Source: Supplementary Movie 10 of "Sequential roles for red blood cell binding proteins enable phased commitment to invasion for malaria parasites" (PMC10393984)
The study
The authors use live imaging and CRISPR-Cas9 editing of Plasmodium knowlesi, whose merozoites (the invasive blood-stage form) are relatively large and clearly polarised, to study two red-cell-binding proteins, NBPXa and DBPα, by tagging, deleting or blocking them.

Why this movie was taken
It belongs to the part on where these proteins are located around host cell entry. It shows a live merozoite whose DBPα carries the fluorescent protein mNeonGreen at its C-terminus (green), with red blood cells; no inhibitor is mentioned for this movie. Left: transmitted light merged with green. Right: green alone. The printed clock runs from 0 to 59 s, about one frame per second. A white arrow appears in both panels; its meaning is not explained. The red cells are probably human, but this is not stated for this movie. A scale bar is drawn but its length is not given.

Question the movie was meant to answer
Where is the DBPα signal on the merozoite during its encounter with a red blood cell, and does its position change over time?

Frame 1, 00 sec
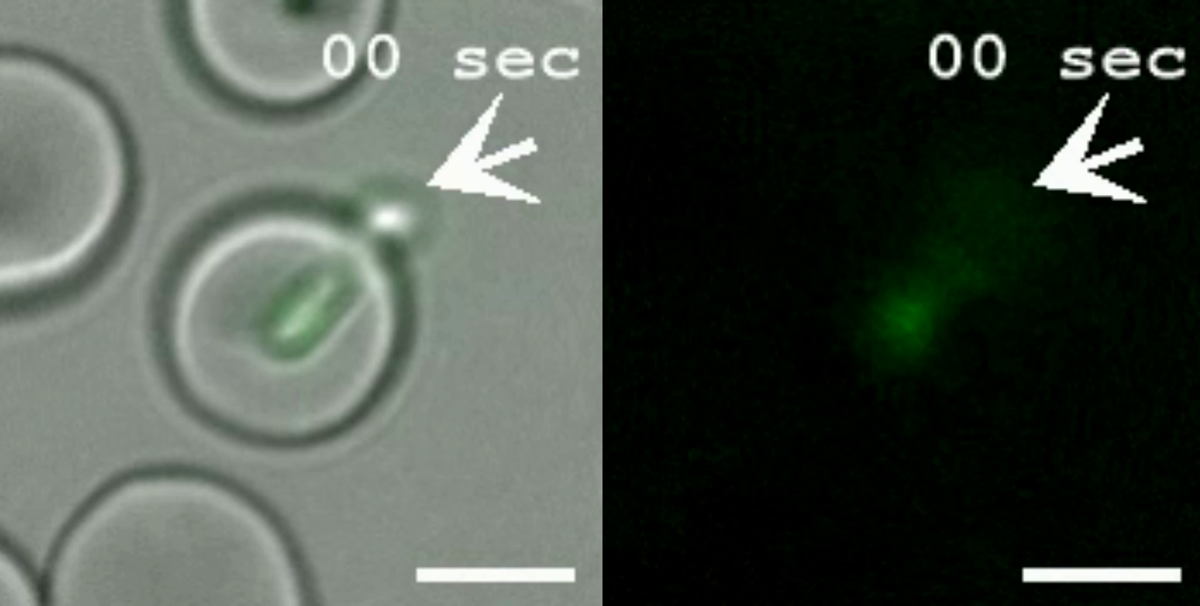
A *Plasmodium knowlesi* merozoite is engaged with a red blood cell, a host it must enter to replicate. From other work, merozoites first glide over and deform the red cell, then turn their apical end onto its membrane (PMC13212327). Secretory organelles there release adhesins, a tight junction forms, and an actin-myosin motor drives the parasite into a vacuole. DBPα is a membrane-spanning ligand stored in micronemes; in human red cells its receptor is the Duffy antigen, DARC (PMC6062950). Because mNeonGreen sits on the C-terminal tail, it reports both stored and surface DBPα, so a change in its position could reflect secretion, movement along the membrane or turning of the parasite.

Here an elongated merozoite lies within the red cell's outline. DBPα is concentrated at the end nearer the cell's centre, probably the apical end, with weaker signal extending back. Fine lines running from the parasite suggest that the host membrane is creased around it, but this single view cannot separate a parasite lying on or indenting the surface from one already inside. The authors' arrow points instead at a refractile body on the rim, with faint DBPα haze around it. This is probably a second merozoite, seen end-on or out of focus, and the one they want followed, so there may be two parasites on this host at different stages.

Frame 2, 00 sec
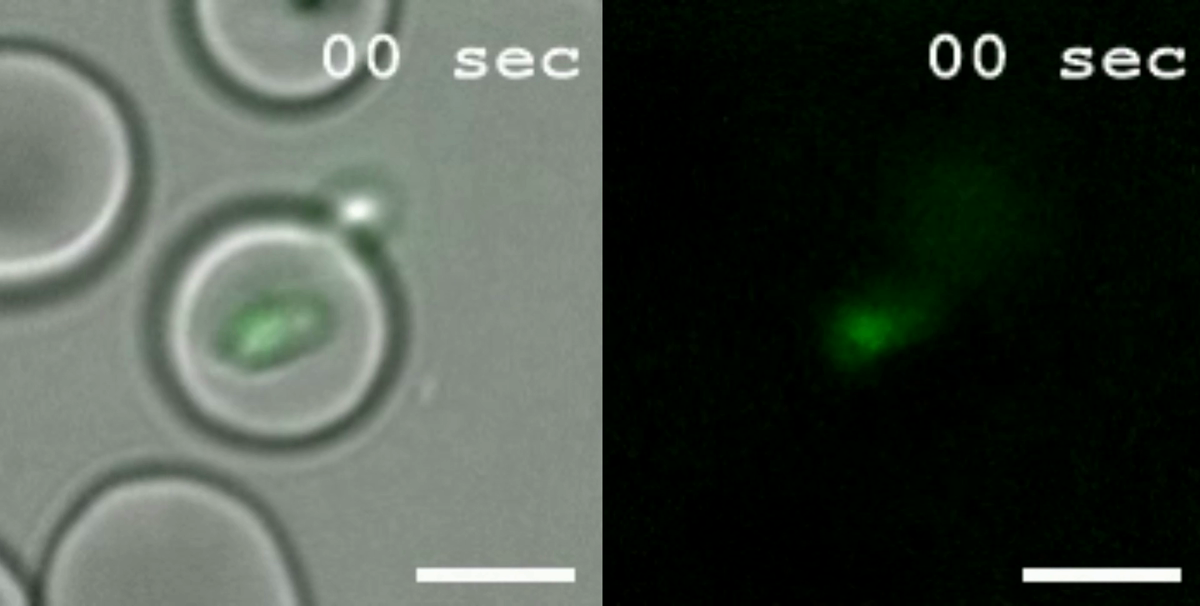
The merozoite is moving over or within the red cell with its DBPα-rich end in front, about one micrometre if the red cell is roughly 7 µm wide, and its long axis has swung round. The host cell itself barely shifts, so the parasite is not simply drifting with it. In other work, *P. knowlesi* merozoites glide on surfaces at around 1 µm/s, driven by actin-myosin, so this is probably gliding before entry, although passive rocking of an attached parasite cannot be excluded.

DBPα remains concentrated at the leading end, which supports calling that end apical. The focus looks tighter and brighter, but refocusing or tilting could explain this as well as protein redistribution. The creases beside the parasite have faded, consistent with a transient host deformation relaxing. The faint haze near the rim now separates from the merozoite, so at least part of what I read as its trailing signal probably belongs to the refractile body there.

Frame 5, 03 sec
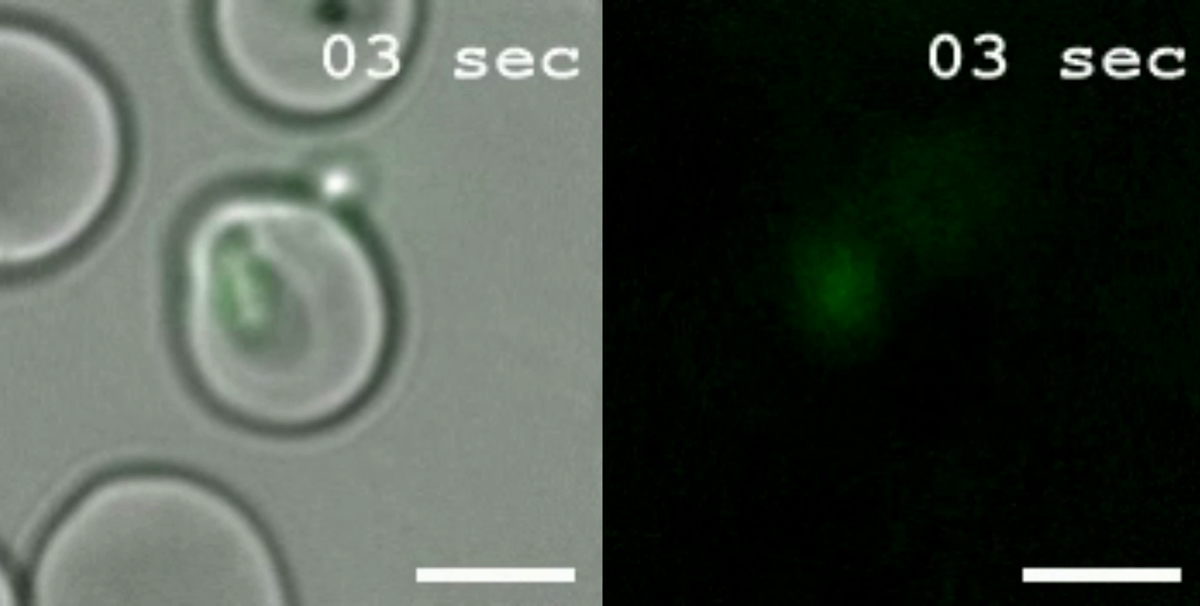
The merozoite pivots sharply on its host and shifts about a micrometre toward the rim, and the red cell now deforms around it: the rim beside the parasite flattens into a shoulder and curved folds flank its body. An adherent parasite pulling or pushing on the membrane with its actin-myosin motor would do this. The returning folds favour strong surface engagement before or around entry over a parasite resting passively inside, but they do not show that entry has begun.

DBPα is patchy along the body early in the turn, then stronger toward the end away from the rim, and finally a diffuse patch around mid-body. Because the large turn makes the two ends hard to track and the last signal is blurred, tilt or defocus could explain this as well as redistribution. My earlier identification of the leading, DBPα-rich end as apical is weakened, since the end now against the rim is not the brightest.

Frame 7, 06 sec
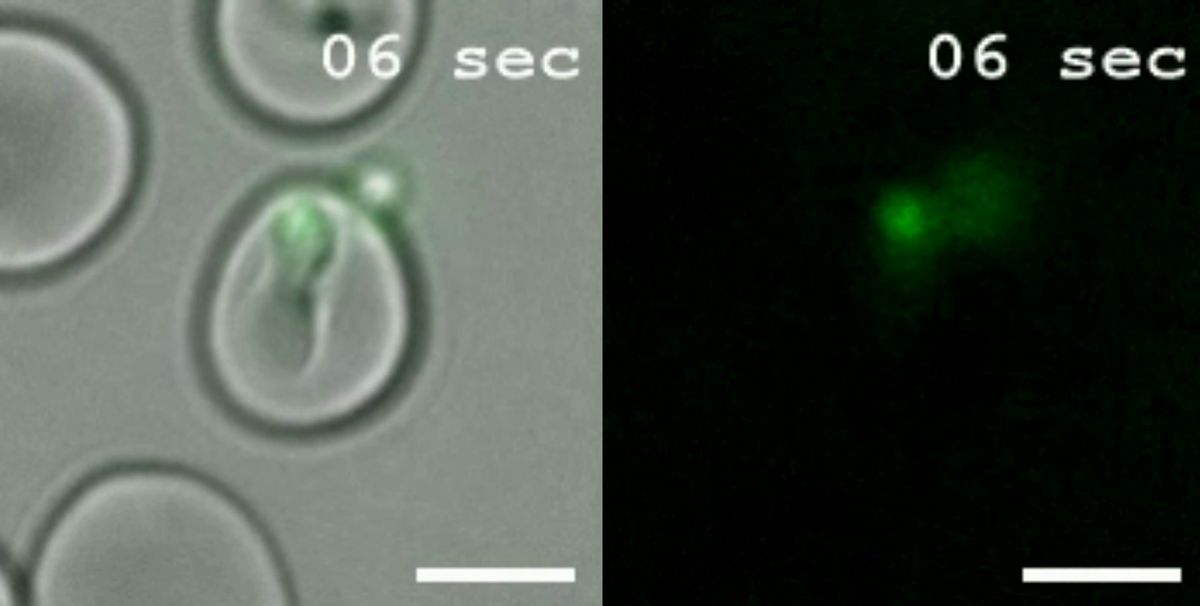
The merozoite swings its long axis round again and advances one to two micrometres along the host to the rim, with its DBPα-rich end in front. The red cell deforms strongly in response: it stretches into an egg shape whose narrow end holds the parasite, and a deep crease runs from behind the parasite across the cell. This is probably an adherent merozoite pulling on the membrane with its actin-myosin motor. No tight junction or narrowing of the parasite body can be recognised, so entry is not shown.

DBPα gathers in a compact focus at the rim-side end by 04 s and is still there at 06 s, with weaker signal behind. This revives the reading of that end as apical. The diffuse mid-body patch at 03 s was probably defocus, since the refractile body's signal sharpened at the same time. The tight focus fits an apical microneme store, but cannot distinguish stored from surface DBPα.

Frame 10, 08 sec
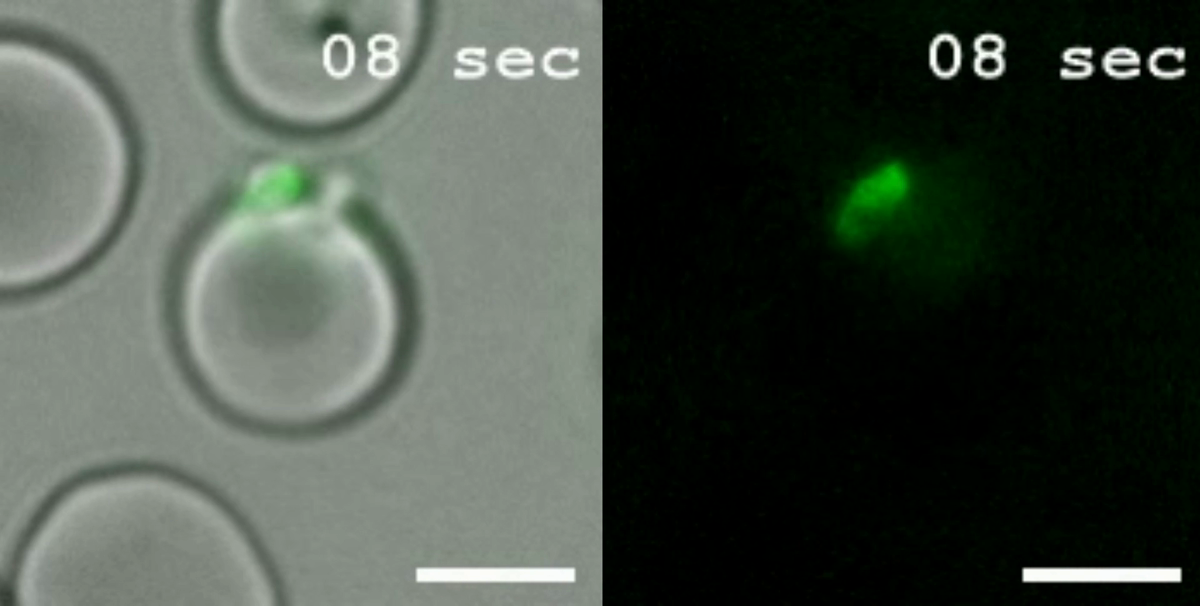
The gliding merozoite rides over the edge of its host with its DBPα-rich end in front. At 07 s it straddles the rim, and by 08 s it lies mostly outside the outline, still in contact. This clean exit settles the earlier doubt: this parasite was on or indenting the surface, not inside. It is probably still gliding before entry, though a rolling host could contribute. The red cell rounds up and loses its deep crease within about a second, as expected of its elastic spectrin-supported membrane once local pulling eases.

Seen more nearly side-on, its DBPα has a bright focus at the leading end and weaker signal along the body toward the host. This supports a polarised, probably apical store. That end does not point into the red cell, so this parasite is not apically attached.

The refractile body on the rim behaves differently. It keeps one place on the host, and at 07 s its own distinct DBPα patch, nearly as strong, lies on its host-facing side, roughly a micrometre deeper than its refractile part. It is therefore a second merozoite, most likely standing on its DBPα-rich apical end, which is the orientation needed for entry. No junction can be resolved.

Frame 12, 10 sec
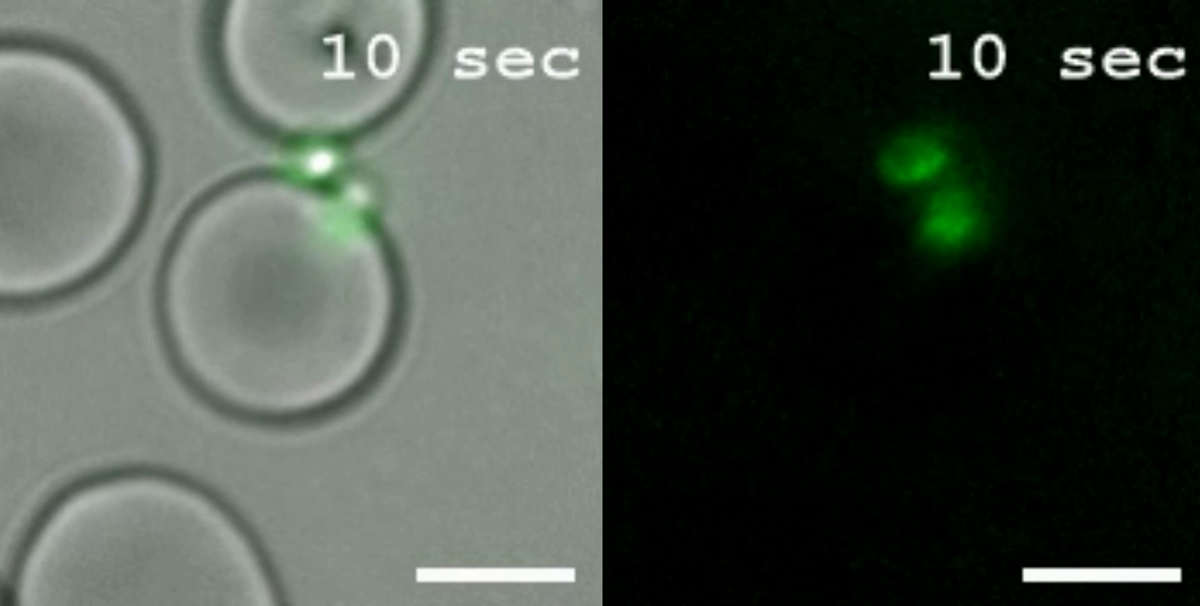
The gliding merozoite now bridges two red cells while the second one appears to start entering. At 09 s the first stands upright in the gap, its rear on the lower host and its DBPα-bright end reaching the neighbouring cell. By 10 s it is wedged between them and looks short and rounded, probably because it tipped toward the viewing axis. The gap narrows too, perhaps because the parasite holds both membranes, although drift may contribute.

The 09 s side view is the clearest evidence yet that DBPα is concentrated at one end, presumably the apical one, with weaker signal lining the body. At 10 s the focus gives way to an uneven ring around the refractile centre, which fits an end-on view; secretion onto the surface is possible but not required.

The second merozoite keeps only a small refractile knob at the lower cell's rim, while its DBPα brightens as a patch just inside the outline, about a micrometre deeper than the knob. A parasite pushing its DBPα-rich apical end into an invaginating host, with its rear still outside, would look like this. A tilted parasite lying over the margin could too, so entry is probable rather than shown.

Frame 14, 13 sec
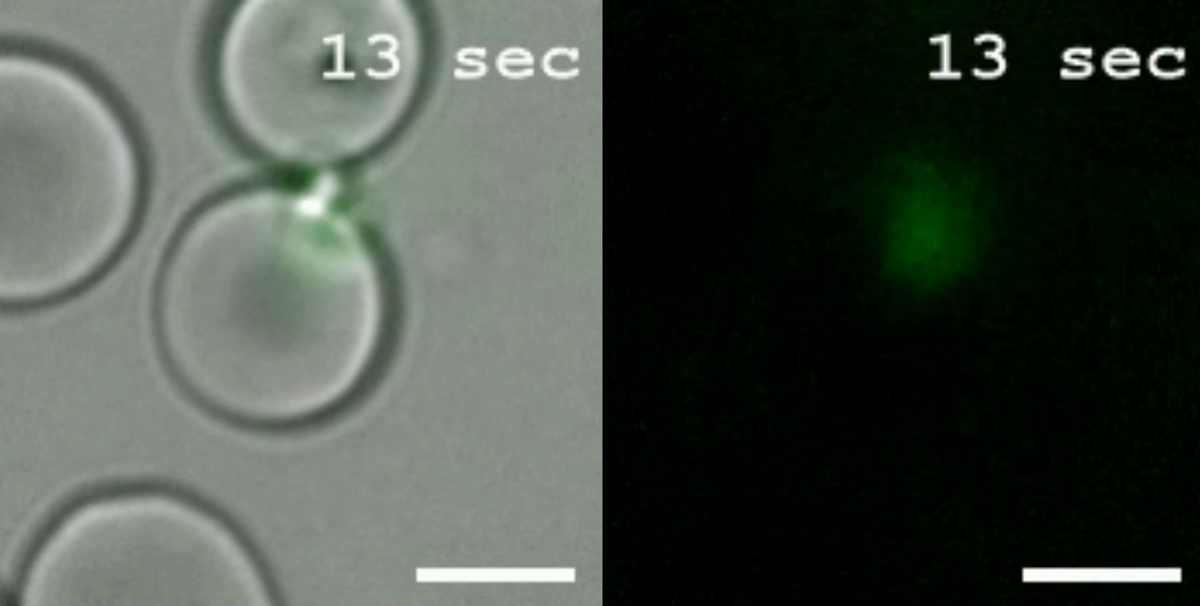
The second merozoite probably continues into the lower red cell while the first slides onto that cell's margin. The second parasite's refractile knob at the rim shrinks and dims by 11 s and is barely recognisable at 13 s, while its DBPα lies inside the outline, roughly a micrometre from the rim. Progressive entry explains both changes, since the part left outside shrinks as the DBPα-bearing part moves in. Nearby refractile material makes the knob hard to follow at 13 s, and a single view cannot prove that the host membrane encloses the parasite.

The two red cells close on each other until their rims nearly touch. The first merozoite, wedged at the contact until 11 s, moves over the lower cell's rim by 13 s. The approach fits drift plus some tethering by parasite adhesins, though flow alone could do it. The lower host stays round, so the strong pulling seen around 6 s has not resumed; an invasion that proceeds without large host deformation would fit this calm.

DBPα on the first merozoite shrinks to a small patch by 11 s, and by 13 s both signals give way to one dim haze. Such a rapid joint loss is best explained by the parasites leaving focus; shedding or dispersal of DBPα is not needed.

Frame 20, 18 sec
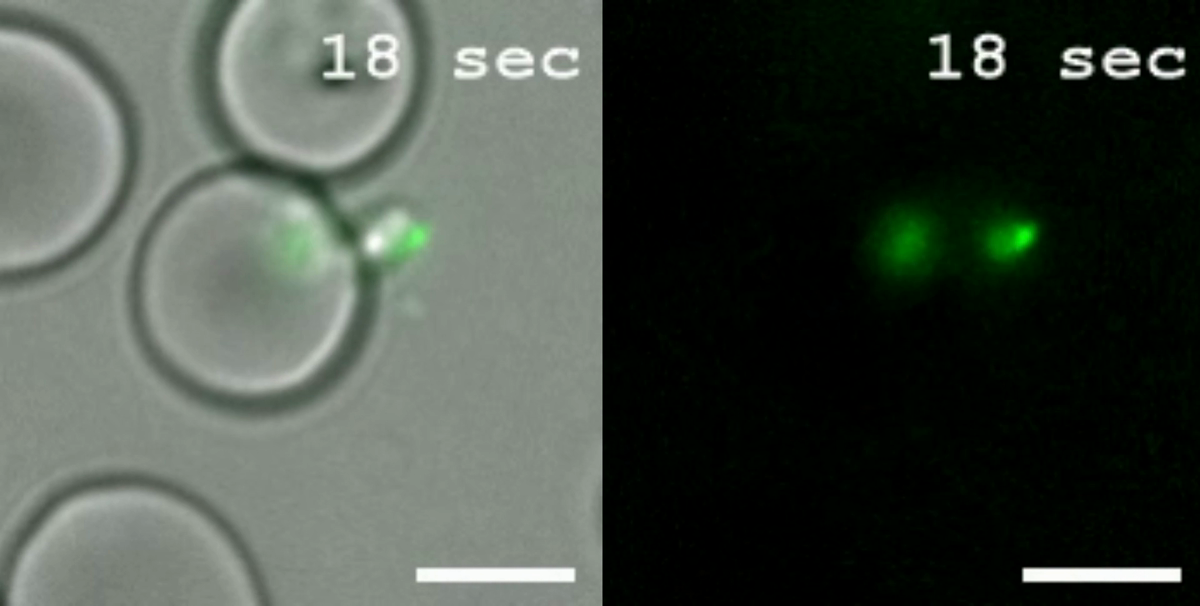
The first merozoite travels around the lower red cell's margin, from the contact between the hosts to its free side, while the second stays inside the outline. The mobile, refractile parasite passes along the host's edge and is outside the rim by 17 s, covering about 3-4 µm relative to its host in 5 s. That is close to gliding speeds reported for *P. knowlesi* (PMC13212327), so motor-driven gliding is likely. The two red cells stay pressed together after it leaves, so it is not needed to hold them.

DBPα returns as two separate sources, which supports defocus as the cause of the 13 s dimming. On the mobile merozoite it is a compact focus at the tip farthest from the host, with the refractile end touching the rim. If that tip is apical, contact is through the rear or side, not an invasive orientation.

The second source is a diffuse patch that moves with the lower cell. It has advanced from about 2.9 to 2.4 µm from the host's centre, and no refractile knob protrudes beyond the rim at its site; only a faint pale trace remains just inside. The second merozoite has therefore probably completed most or all of its entry, led by its DBPα-rich end, although a sealed vacuole cannot be seen.

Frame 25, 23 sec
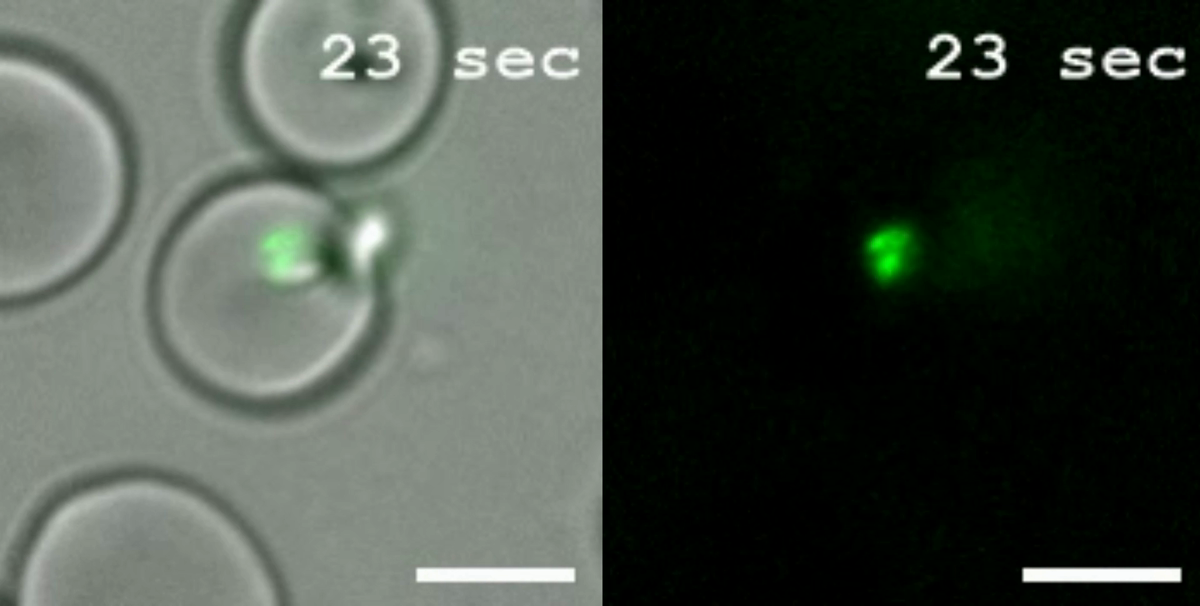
The lower red cell begins to buckle beside the merozoite that has moved inside its outline. That parasite's DBPα advances from about 2.4 to 1.4 µm from the host's centre by 23 s, so it now sits well clear of the rim. A dark fold appears between it and the rim by 21 s and deepens into a notch by 23 s, while the rest of the cell stays round. In the authors' transmitted-light movie of an entry, the host likewise stays round while the parasite sinks in and puckers at that site about two seconds after the last trace of it leaves the rim. The notch is therefore probably the start of the host's response to entry, seen in other work as the first stage of echinocytosis (PMC8206130). Pulling by the outer merozoite, which sits at the same stretch of rim, could add to it.

DBPα on the inner merozoite sharpens from a haze into two or three bright patches on the side facing the host's interior, away from the fold. That is the leading side, so DBPα has probably remained apical through entry instead of being swept to the rear, although focus limits this reading.

The outer merozoite has stopped travelling and pivots about its host-side end, so that end is probably tethered. Its DBPα blurs as it tips.

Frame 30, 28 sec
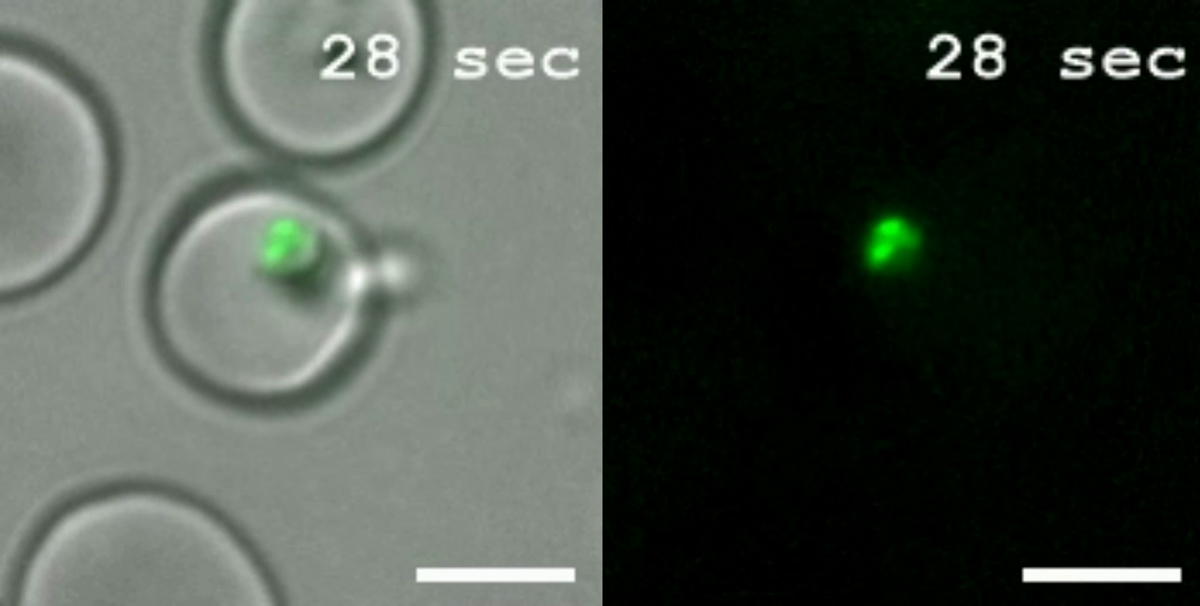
The inner merozoite stays at one place in the red cell while the host membrane keeps puckering around it. The dark hollow beside the parasite swings from its rim-facing side to beneath it, and fine creases radiate from its base at 26-27 s, then fade by 28 s. This local wrinkling probably reflects membrane and skeleton disturbed at the entry site, since other work finds the host starting to change shape immediately after invasion (PMC8206130); parasite pulling on a still-open site is the alternative. The parasite looks rounder and pale-edged, as it would inside a vacuole or tipped end-on.

Its DBPα stays in two or three closely spaced patches, biased away from the hollow and the rim. Small changes in their arrangement fit turning; a steady loss or a sweep along the body is not evident.

The outer merozoite creeps about a micrometre further around the rim and swings outward, still tethered by its host-side end. The inner one does not circle with it, so host rotation is unlikely to explain this; slow gliding is more plausible. The rim notch smooths out as it leaves, suggesting the outer parasite helped shape it.

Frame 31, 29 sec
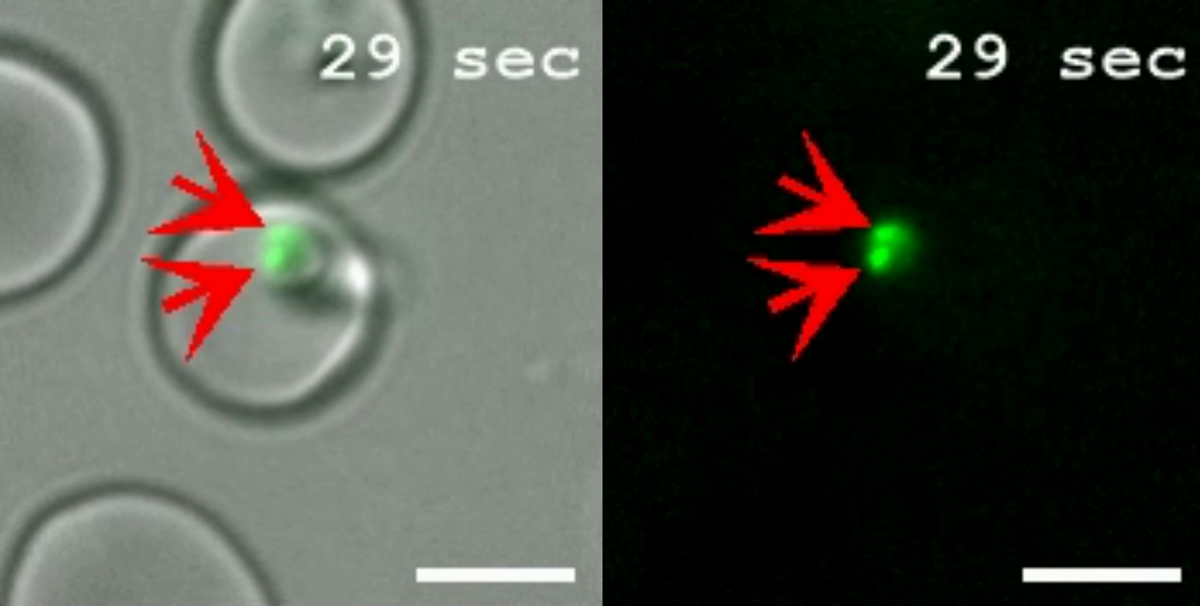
The red cell keeps changing shape around the merozoite that has probably entered it. The dark hollow beside the parasite spreads toward the rim, and the rim bulges into a blunt corner where the outer merozoite sits. Because the outer parasite's projecting end has nearly vanished as its refractile part is drawn against the rim, it probably tipped or slid, and it may be pulling on the membrane there.

DBPα on the inner merozoite now reads as two foci about 0.6-0.7 µm apart, on the side away from the rim, with weaker signal over the pale, rounded body. The authors mark these foci with two arrows. They could be two microneme clusters beside the apex, or two sides of a ring seen in section. A junction that had closed behind the parasite would be expected at its rear, toward the rim; the foci lie on the opposite, leading side, which favours an apical pool. Both were already present at 28 s, and only the weaker rim-facing lobe has faded, so slight turning explains the change. Sealing of the vacuole cannot be seen.

